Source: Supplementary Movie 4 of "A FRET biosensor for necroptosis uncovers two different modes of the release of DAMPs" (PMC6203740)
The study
The authors build a FRET biosensor called SMART, a fragment of the mouse protein MLKL placed between the fluorescent proteins ECFP (donor) and YPet (acceptor). It is intended to report necroptosis, a regulated cell death that depends on RIPK3 and MLKL. They film it in living cells given different treatments.

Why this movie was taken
It is one of a set testing the sensor's specificity. L929 mouse fibrosarcoma cells stably expressing SMART are treated with CCCP, a chemical uncoupler, used to test a RIPK3-independent type of death (necrosis). Left panel: FRET/CFP ratio in pseudocolour; the colour scale is not shown in the frames. Right panel: transmitted light (DIC) merged with SYTOX Orange, displayed in cyan, a dye that stains nuclei when the plasma membrane becomes permeable. The printed clock runs from 80 to 190 min; the paper does not say explicitly what its zero is, and the frame interval is not stated. Scale bar 20 µm.

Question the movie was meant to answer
Does the FRET/CFP ratio change in a CCCP-treated cell, in which direction, and how does any change relate in time to cell shape and SYTOX staining?

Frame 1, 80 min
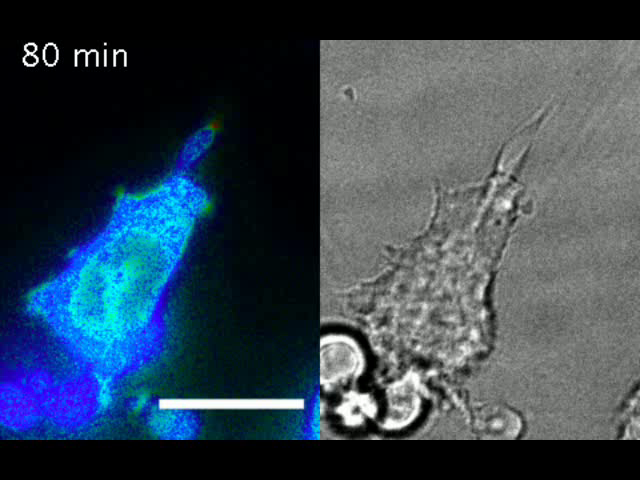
The L929 fibrosarcoma cell at the centre is still spread and attached, with a tapering process at one end and short protrusions along its margin. Its nucleus takes up no SYTOX Orange, so its plasma membrane still excludes the dye at 80 min, a time probably counted from CCCP addition.

In necroptosis, RIPK3 phosphorylates MLKL, which oligomerises and permeabilises the plasma membrane. SMART carries an MLKL fragment between ECFP and YPet, so a change in its conformation or assembly should alter energy transfer and the FRET/CFP ratio. CCCP acts elsewhere: it carries protons across the mitochondrial inner membrane, collapsing the gradient that drives ATP synthesis. If glycolysis cannot compensate, ion pumps fail, and the cell can swell and rupture without RIPK3. The test is whether the sensor stays quiet through such a death.

The sensor fills the cell body, and its ratio differs modestly between the central region, probably containing the nucleus, and the surrounding cytoplasm. This is the baseline for later comparison; without a scale it has no absolute value, and the thin, dim edges are unreliable. The rounded, refractile neighbours have detached or retracted but are also SYTOX-negative, so rounding alone does not show membrane rupture.

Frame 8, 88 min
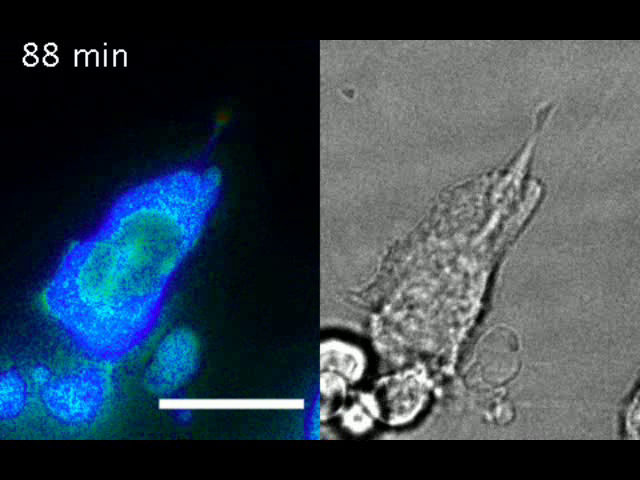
The cell is pulling in its margins but remains alive by the dye test. Its side corners withdraw, the body becomes narrower and smoother, and the long process thins to a thread with a small bead at its tip. Small bulges at the base of that process form and disappear within minutes. Such reversible blebbing usually needs a working actomyosin cortex, so the cell probably still has ATP, perhaps from glycolysis, despite the uncoupler.

Below the cell, smooth rounded blebs change from minute to minute, and by 88 min one is large and pale. It contains SMART but few visible granules, as expected if cytosol fills a membrane lifted off its cortex; whether it belongs to this cell or a neighbour is unclear.

The central region, probably a lobed nucleus or two nuclei, keeps its higher ratio, while the cytoplasm shifts at most slightly, which thickness or focus could explain. SYTOX remains absent, so shape is changing without membrane permeabilisation or a clear sensor response.

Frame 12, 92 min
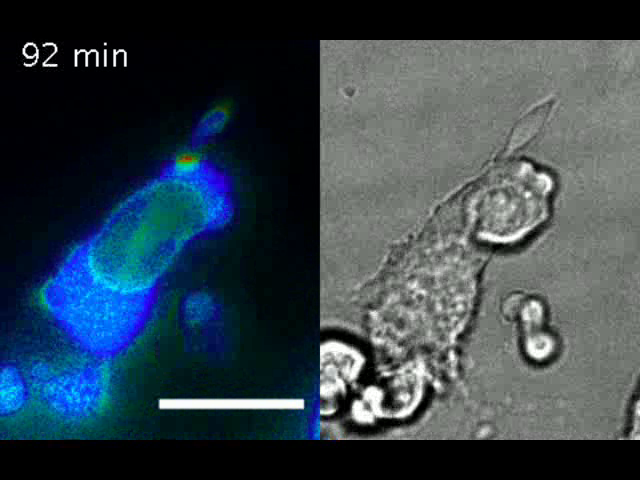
The cell's cortex is now probably contracting unevenly, driving its contents toward the process-bearing end, where a rounded bulge rises beside the process base. The bulge is a small refractile knob at 90 min and a broad dome with smaller blebs by 92 min, above a narrowed waist. The nucleus shifts the same way, its leading half now reaching into the bulge. Local detachment or cortical weakening with pressure-driven flow could also explain this. The process's beaded tip fills into a spindle, as if cytosol were entering it.

The nucleus is now a smooth oval with a lengthwise fold, favouring one folded nucleus over the two I allowed earlier. The separate pale bleb splits into lobes and condenses into refractile beads, so it is not simply swelling toward rupture.

SMART's ratio in cytoplasm and nucleus stays near baseline. One high spot at the process base is small and lies on a fast-moving thin edge, so it is probably misalignment between donor and FRET exposures. SYTOX remains excluded: violent shape change precedes detectable permeabilisation.

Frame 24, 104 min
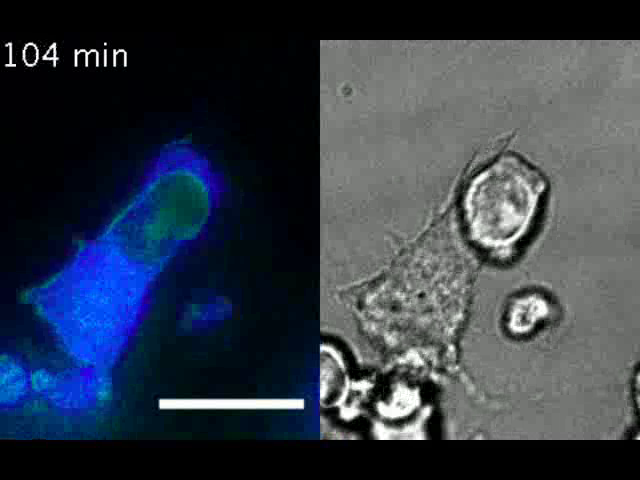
The cell has settled into two mechanically different parts. The process-end bulge rounds into a refractile ball by 94 min and then mostly holds its size, while the rear stays flat, granular and attached. Adhesion probably anchors the rear while cortical tension rounds the lifted lobe; a locally weakened cortex filled by pressure would look similar. The lack of steady growth argues against runaway osmotic ballooning so far. Small protrusions still come and go on the lobe, so its surface remains dynamic.

The nucleus appears to straddle the two parts, its leading half rounded within the lobe and its trailing half narrowing back into the flat body. The process shortens mainly after 100 min, drawing its spindle in beside the lobe.

SMART's high spot at the process base is gone by 94 min, supporting a motion artefact. In the flat rear cytoplasm the ratio drifts lower in small steps, while the nuclear region keeps its value. Thickness hardly changes in that rear, so it is a poor explanation. SYTOX-negative neighbours drift the same way, which suggests a shared cause such as acceptor bleaching or cytosolic acidification: CCCP acidified the cytoplasm of plant cells (PMC4899852), and YFP acceptors are prone to bleaching and pH effects (PMC5607329). SYTOX remains excluded, so sustained partial rounding still brings no permeabilisation.

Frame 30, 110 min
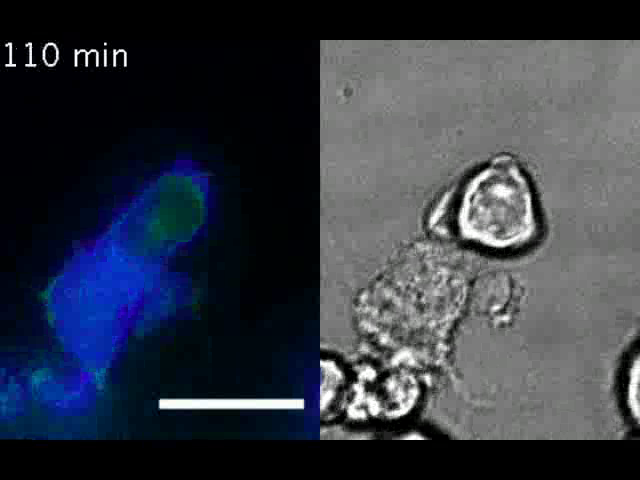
The cell is giving up its remaining spread shape. The lobe's fine edge fibres withdraw by 106 min, and the shortened process folds into a refractile wedge beside it. The flat rear keeps its pointed side corner until 108 min, then loses it and rounds off by 110 min, probably as adhesions there release under cortical tension. The lobe is no larger, and a pale bleb at its tip appears at 108 min and shrinks by 110 min, so steady osmotic swelling is still not evident.

The small SMART-containing body beside the cell becomes two-lobed with a thin thread, then flattens against the cell's flank, where its sensor signal joins the cell's. It may be a tethered bleb of this cell being drawn back in, though a neighbour's fragment making contact would look similar.

SMART's signal is dimmer at 110 min, but its ratio barely changes. Focus or thinning could explain this; some leakage is possible, but SYTOX remains excluded from the nucleus, giving no sign of permeabilisation.

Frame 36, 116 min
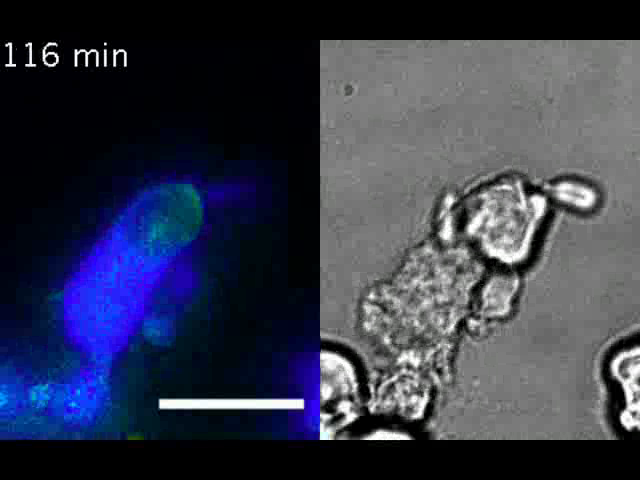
The rounded lobe is now remodelling its surface again and pushes out a new protrusion. It is a smooth, refractile ball through 112 min, becomes angular and blebbed at 114 min, and by 116 min carries an elongated, refractile bleb on a narrow neck. Cytosol is probably driven through a weak point in the cortex, since SMART appears faintly in the bleb. The lobe also looks less refractile, so it may be flattening or giving up volume, although focus may contribute. This is still local herniation, not ballooning of the whole cell.

The rear stays granular while it narrows and draws in its side corner. The body at its flank rounds up, sheds or regroups small beads and remains distinct, so my suggestion that it was being drawn back in is not supported.

SMART's ratio in the rear cytoplasm steps down between 114 and 116 min, faster than its earlier slow drift and while its signal brightens rather than fades. The rear is narrowing and probably thickening, so overlap with other layers may contribute, but the cytoplasmic decline is now clear. A rounded, SYTOX-negative neighbour at the field's edge shows a similarly low ratio. The nucleus keeps a higher ratio and excludes SYTOX, so permeabilisation remains undetected.

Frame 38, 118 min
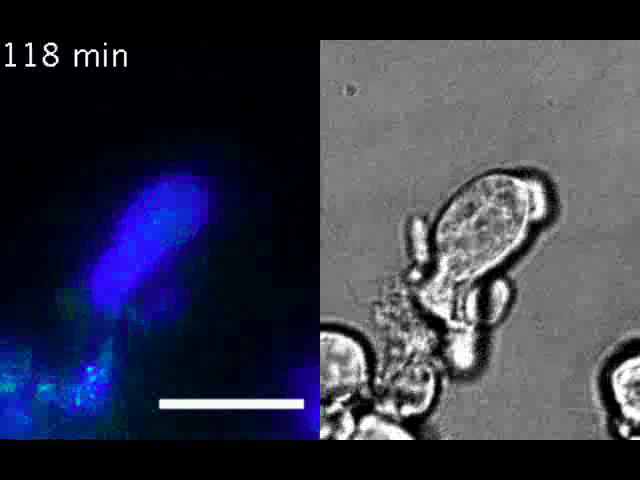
The cell's attached rear now gives way, and its contents are drawn into the lobe within about two minutes. The separate flat rear and ball merge into one smooth oval tapering to a narrow base, and SMART withdraws with it. A granular patch with little sensor stays where the rear lay, probably retraction remnants or adherent membrane, though an underlying neighbour is possible. Adhesion failure under cortical tension would explain such speed; passive recoil is also possible, so this need not mean ATP is plentiful. The lobe enlarges, against my suggestion that it was losing volume, but the cell redistributes its contents rather than clearly swelling.

The necked bleb gives way to a refractile cap, while a bright bleb appears near the rear, so surface herniation continues.

SMART's higher-ratio zone in the lobe drops almost to the cytoplasmic value as its signal nearly doubles, as expected if dense cytoplasm now lies over or under the dimmer nucleus. That explains the loss of contrast, but not the lower ratio of the cell as a whole, which continues the cytoplasmic decline seen before detachment. SYTOX remains excluded, so even detachment has not detectably permeabilised the membrane.

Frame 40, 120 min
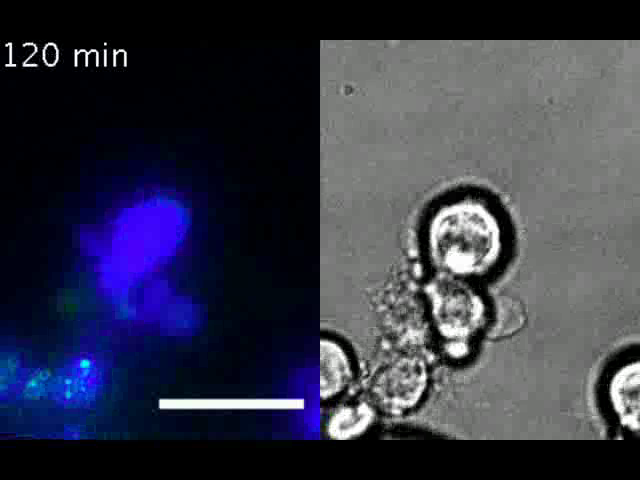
The cell has rounded up almost completely. Its oval body becomes a compact, strongly refractile ball, while a smaller granular lobe rounds below it and keeps a bright bead at its far end. With the rear's anchorage lost, cortical tension probably pulls the main body toward a sphere and pinches it from material left at the base. The smaller outline does not prove volume loss, because a rounder cell is also taller.

The tip's refractile cap is gone, probably absorbed. Beside the lower lobe, where a refractile bleb stood, a smooth, pale, thin-edged bleb now contains SMART. Dilute cytosol under detached membrane would look like this, so local swelling is possible, but the cell as a whole is not ballooning.

SMART's higher-ratio zone has not clearly returned, and the main body is more uniform and clearly lower in ratio than when spread, its brightest part close to the lowest value the display shows. Overlap of nucleus and cytoplasm can explain the uniformity, but the fall itself may reflect a changed cytosol, such as acidification. The sensor's more elongated outline suggests the cell moved between exposures. SYTOX remains excluded, so the membrane barrier has survived rounding.

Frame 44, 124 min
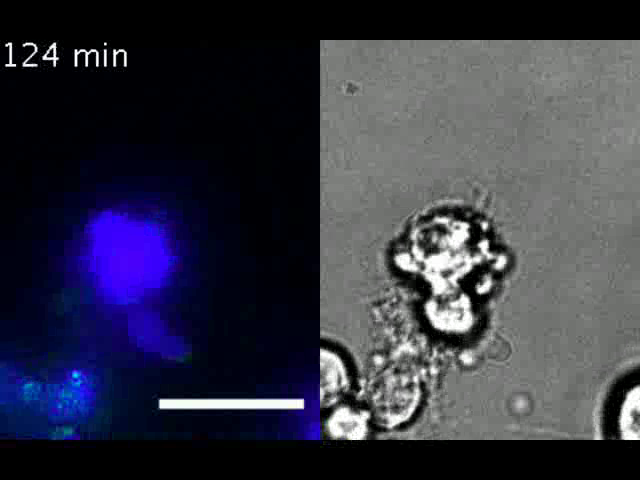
The cell's surface now breaks into vigorous blebbing, so the smooth sphere was only a brief stage. By 122 min the ball is angular and has a refractile knob on its flank; by 124 min small refractile blebs crowd both sides of the main body and its waist. This spread suggests that the cortex is rupturing or detaching from the membrane at many points under internal pressure. Actomyosin contraction with some remaining ATP would explain it, but a failing cortex could bleb passively. The lower lobe stays connected, and the pale bleb beside it shrinks instead of ballooning, so osmotic swelling of the whole cell is still not evident.

SMART concentrates in a compact main body, with a dimmer extension through the lower lobe toward the pale bleb. The higher-ratio zone remains absent, and the low, uniform ratio has now persisted for several minutes near the bottom of the displayed range. This is a real cell-wide fall in the displayed ratio, but it runs opposite to the rise SMART gives in necroptosis (PMC9722793), so it does not look like MLKL-type activation. SYTOX remains excluded, so this blebbing precedes detectable permeabilisation.

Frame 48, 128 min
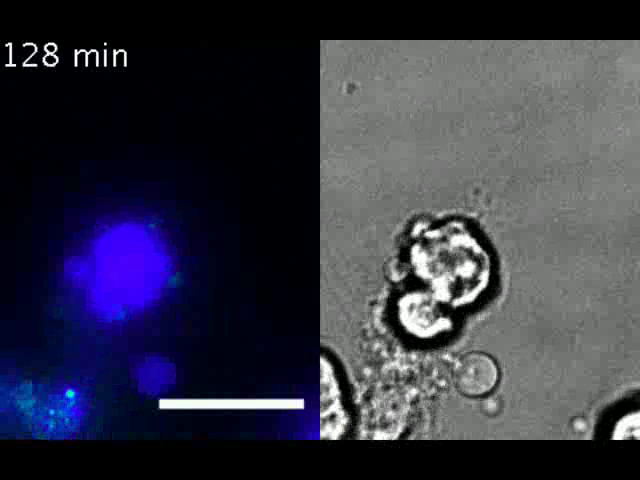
The cell's blebbing is now changing character: on the main body, refractile blebs are reabsorbed or merge with the surface, while the pale bleb near the base, after its brief shrinkage, inflates into a smooth sphere about 6 µm across. It reaches that size by 126 min and holds it to 128 min. Its round, thin-edged, nearly granule-free form suggests cytosol inside membrane lacking a contractile cortex. Water entry or pressure-driven flow could fill it. SMART remains inside, but its signal is separated from the main body's by 126 min, so the bleb may have pinched off or keep only a thin tether.

The main body becomes smoother on one side; on the other, a small pale bleb also contains SMART. The lower lobe swings sideways but stays attached, so swelling remains local.

SMART's ratio stays uniform and low. Because it already lies near the bottom of the displayed range, a further decline might not show, but a rise would, and none appears. SYTOX remains excluded: bleb inflation still precedes detectable permeabilisation.

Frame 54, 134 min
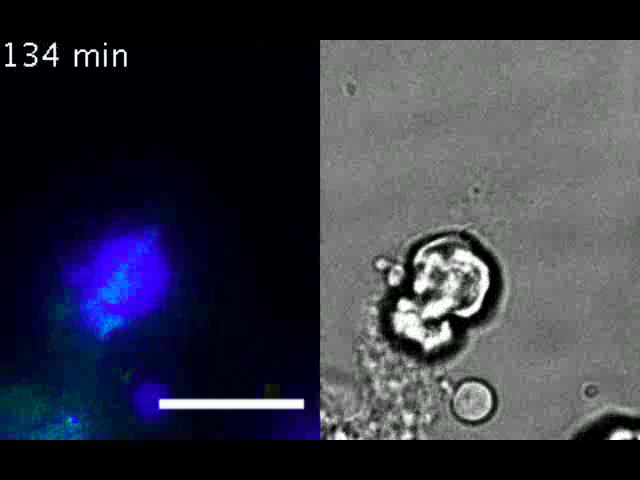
The cell's SMART ratio is no longer uniform. A higher-ratio zone appears faintly in the lower lobe by 130 min, spreads along the adjoining flank by 132 min and is clearest at 134 min. This reverses the earlier decline locally and weakens the case for a lasting sensor decrease. A local change in sensor conformation is possible, but so are contents reshuffling in a thick, moving cell, donor-FRET misalignment, or autofluorescence showing through as SMART dims. It must persist to count as a response.

The lower lobe loses its round form and becomes lumpy, with dark, vacuole-like spots at 132 min, while the flank's pale bleb gives way to two beads by 134 min. The surface is therefore still remodelling, without whole-cell ballooning.

The pale sphere, still carrying SMART, moves about 4 µm farther away and shrinks slightly, supporting its release as a sealed vesicle, though a fine tether remains possible. SYTOX still stays out of the nucleus.

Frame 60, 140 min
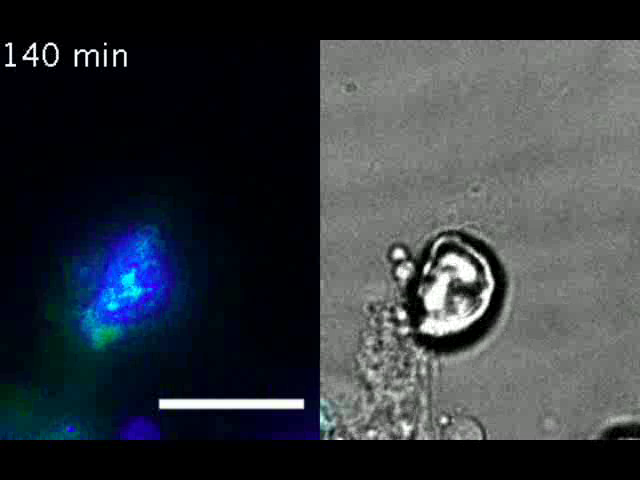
The cell pulls its lower lobe back into the main body and becomes one compact dome. The lobe narrows to a wedge by 136 min, loses the waist by 138 min and is absorbed by 140 min. Remaining cortical tension could do this, but recoil or loss of the last anchorage would look similar. Fine threads now trail from the base beside the granular patch, probably retraction fibres. The dome gains no obvious volume.

SMART's ratio now rises through the whole body within about six minutes, not only in the patch seen at 134 min, and central patches and the base become highest. The body only regains a ratio like that of about 100 min and does not exceed its starting value, so this is recovery from a trough, unlike the large uniform rise of TNF plus zVAD-treated cells in the same study. Its signal dims by roughly a fifth meanwhile, so slow sensor loss leaving more autofluorescence, or a shift in cytosolic pH, could explain it. The detached sphere keeps its low ratio, so the cell's change is not a drift of the whole recording.

A neighbour at the field's edge takes up SYTOX from 138 min, showing that the dye can report permeabilisation here; the central cell still excludes it. The sphere drifts farther away and loses refractility by 140 min, yet SMART's signal remains there.

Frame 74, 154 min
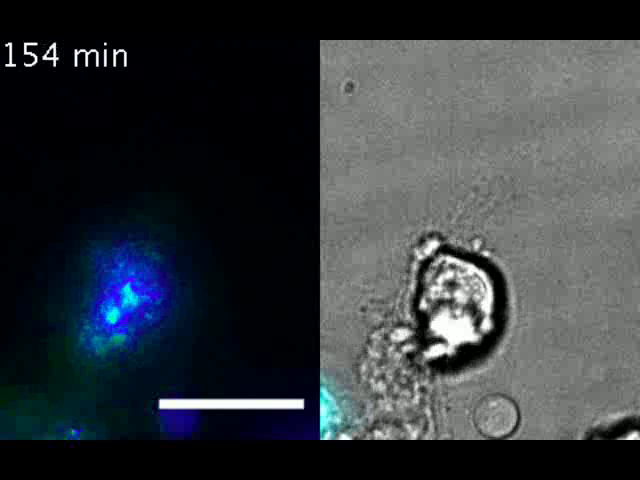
The cell has entered a slower phase: it stays compact, with no clear swelling, while its contents reorganise inside. Its refractile material gathers toward the base as the opposite half becomes paler and granular, most clearly at 152 to 154 min. Water entry or loss of dense cytoplasm could lower refractility there, but slow rotation, thinning or focus would also do so. The outline turns angular, and the two flank beads shift to the shoulder and become one irregular bleb, so the surface still remodels, though less violently. Whether this reflects falling ATP cannot be told.

SMART's cell-wide ratio stops rising and holds close to its 140-min level, while its signal dims a little more. The higher-ratio patches condense into two central foci and the spot at the base fades. Foci within thick, refractile contents may be organelle autofluorescence or optical effects rather than sensor assembly.

The drifting vesicle keeps its size and its SMART at a low, even ratio, suggesting an intact membrane despite its pale look. The edge neighbour's SYTOX signal grows stronger by 154 min, yet the central cell still excludes the dye.

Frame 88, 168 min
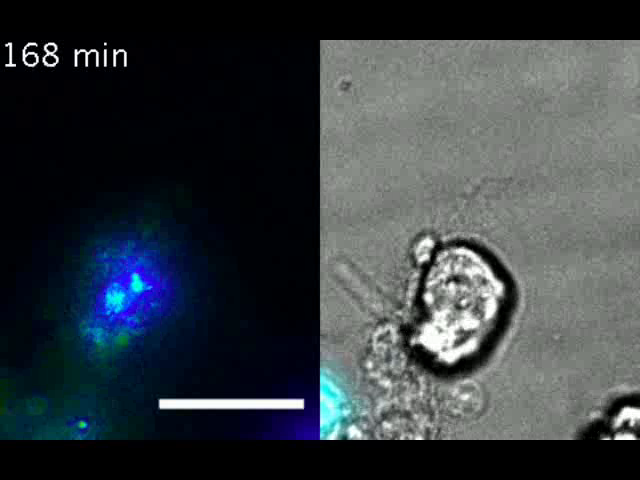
The vesicle shed earlier appears to rupture, while its parent cell keeps its barrier. The vesicle still holds SMART inside a smooth, thin rim at 158 min; by 160 min its sensor signal is gone and it is a pale, granular ghost, which then shrinks. So abrupt a loss, after a long stable period, fits membrane failure releasing soluble sensor, perhaps after osmotic stress, though defocus could hide some signal. SYTOX cannot report this break if, as is likely, the vesicle lacks DNA. Its ratio stays low and even to 156 min, then edges up at 158 min as its signal begins to dim. Early leakage exposing background or autofluorescence would do this, although a small focus change could too.

The cell's pale, granular region spreads toward the base, and by 166 min the projecting base is drawn in and the outline becomes a smoother oval. Slight swelling or dilution of the cytoplasm could contribute, but rotation or flattening would look similar, and ballooning is still absent. SMART's cell-wide ratio and its two central high-ratio foci persist without further change, and the nucleus still excludes SYTOX.

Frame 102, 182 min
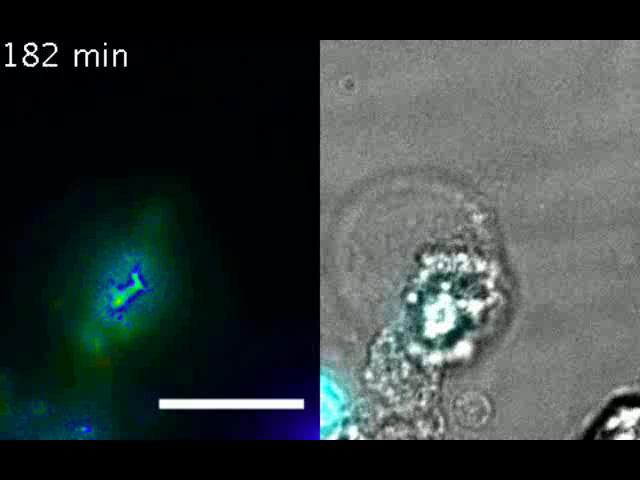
The cell now ruptures, ending its long compact phase. At 170 min the shoulder bleb is gone and a granular wisp carrying a faint, higher-ratio signal extends from the same end, perhaps the first local leak or debris; the body is still a refractile ball at 172 min. By 174 min smooth lobes push out on opposite sides, and by 176 min one side carries a thin-edged balloon about 18 µm across, which expands to over 20 µm by 182 min with a fainter rim, while granular remnants stay behind. This is the ballooning absent until now. Probably ion pumps have failed and water has entered, lifting membrane off a collapsed cortex as contents dilute toward the medium.

SYTOX stays undetectable in the nucleus at 176 min, then stains the probable nucleus faintly by 180 min and more by 182 min. Permeabilisation may begin earlier, since dye must accumulate to show.

SMART's body signal falls by about a third from 172 to 176 min without distinctly filling the balloon, suggesting leakage or dilution. The remaining signal shifts to a higher ratio with rupture and before visible SYTOX; foci, base and wisp are highest. TNF plus GSK'872-treated apoptotic cells in the same study also shift upward as they finally lyse and dim, so this favours autofluorescence or trapped material over MLKL activation.

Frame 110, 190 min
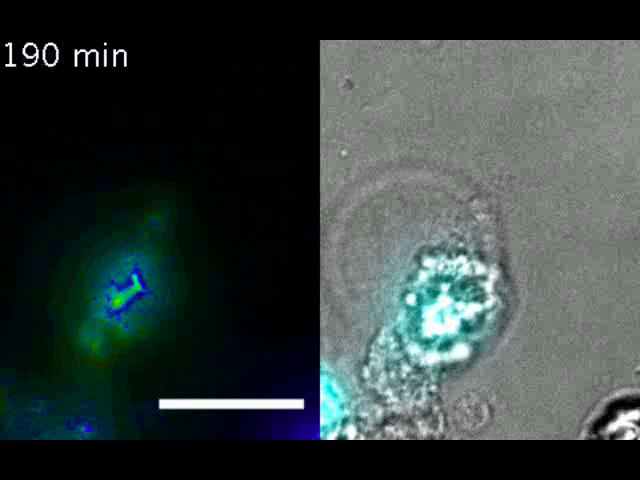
The cell is now a permeabilised corpse: SYTOX enters and binds DNA in the probable nucleus, with staining rising from faint at 182 min to strong at 190 min. This gradual rise fits dye accumulating through an already leaky membrane. Its halo around the granular remnant is probably out-of-focus light, though nuclear swelling or escaping DNA could add to it.

The balloon's thin rim persists with little further expansion. Once a membrane leaks solutes, the osmotic drive for swelling dissipates. The granular remnant also holds its shape, with no visible blebbing or retraction.

SMART's residual signal keeps the same ratio pattern while SYTOX climbs, so the shift at rupture does not progress with dye entry. Before rupture the ratio had fallen cell-wide during rounding and then partly recovered, never rising above its starting level through the intact cell. TNF plus zVAD-treated L929 cells in the same study instead climb to the top of the display more than 20 min before SYTOX. The comparison favours leakage, dilution, pH or autofluorescence over MLKL-like sensor activation, although one cell without a printed colour scale cannot prove specificity.

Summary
CCCP collapses the mitochondrial proton gradient. When ATP can no longer support ion pumps and the cortex, a cell can swell and rupture without RIPK3-driven MLKL activation, the process SMART is meant to report. This L929 cell is spread and SYTOX-negative at 80 min. Its margins withdraw, a lobe rounds up at the process end by 94 min, and the attached rear gives way at 118 min. The cell then rounds and blebs vigorously by 124 min, probably through cortical tension and pressure. It sheds a SMART-containing vesicle, separate by about 126–134 min, and draws its lower lobe back in by 140 min. It stays compact and SYTOX-negative until at least 172 min. At 174–176 min lobes and then a thin-edged balloon expand as SMART's signal falls, probably because water enters and the membrane fails. SYTOX stains the probable nucleus faintly by 180 min and strongly by 190 min. The order is therefore shape loss, long compact phase, ballooning with sensor loss, then visible dye entry.

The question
Largely answered for this cell: the ratio does change, but not as in necroptosis. In TNF plus zVAD-treated L929 cells of the same study the displayed ratio climbs through the whole cell to the top of its range more than 20 min before SYTOX, the rise reported for active SMART (PMC9722793). Here the cytoplasmic ratio drifts down from 80 min, steps down at 116–120 min as the cell rounds, and lies near the bottom of the display until 132 min. From 134 to 140 min it recovers through the whole cell to about its 100-min level, dimming meanwhile, and holds to 172 min without exceeding its starting value. At rupture the dimmed residue shifts upward, about 4–6 min before visible SYTOX, then stays constant as staining grows; apoptotic cells of the same study also shift upward when they lyse. Acidification, bleaching, leakage, autofluorescence and overlap could explain these changes. The movie fits a lack of MLKL-like activation, but one cell without a printed scale or separate channels cannot establish it, and a shared scale between movies is assumed.

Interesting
1. The cell detaches at 118 min but ruptures only near 174 min. Residual glycolytic ATP may sustain its barrier. The delay is clear; the cause is a guess. An ATP sensor, with glucose withdrawn or glycolysis inhibited, would test it, and osmotic protectants would test whether swelling drives rupture.

2. A shed vesicle keeps SMART for over 30 min, then loses it abruptly by 160 min, before its parent ruptures. Its ratio edges up just before the loss, as the cell's does at rupture, so the upward shift probably belongs to leakage. Membrane lacking cortical support may fail earlier. Signal loss is well supported; rupture is likely but defocus remains possible. A membrane dye, a soluble cytosolic marker and z-stacks would help.

3. The ratio falls and then recovers through the intact cell, and neighbours share the slow early drift. CCCP acidified the cytoplasm of plant cells (PMC4899852) and YFP-based FRET sensors are pH-sensitive (PMC8471286), so pH is a candidate; bleaching cannot by itself explain the recovery. The changes are clear, their cause a guess. A pH indicator, a SMART variant that cannot respond, and separate donor and acceptor channels would separate these; sensor-free cells and organelle markers would identify the central high-ratio foci.

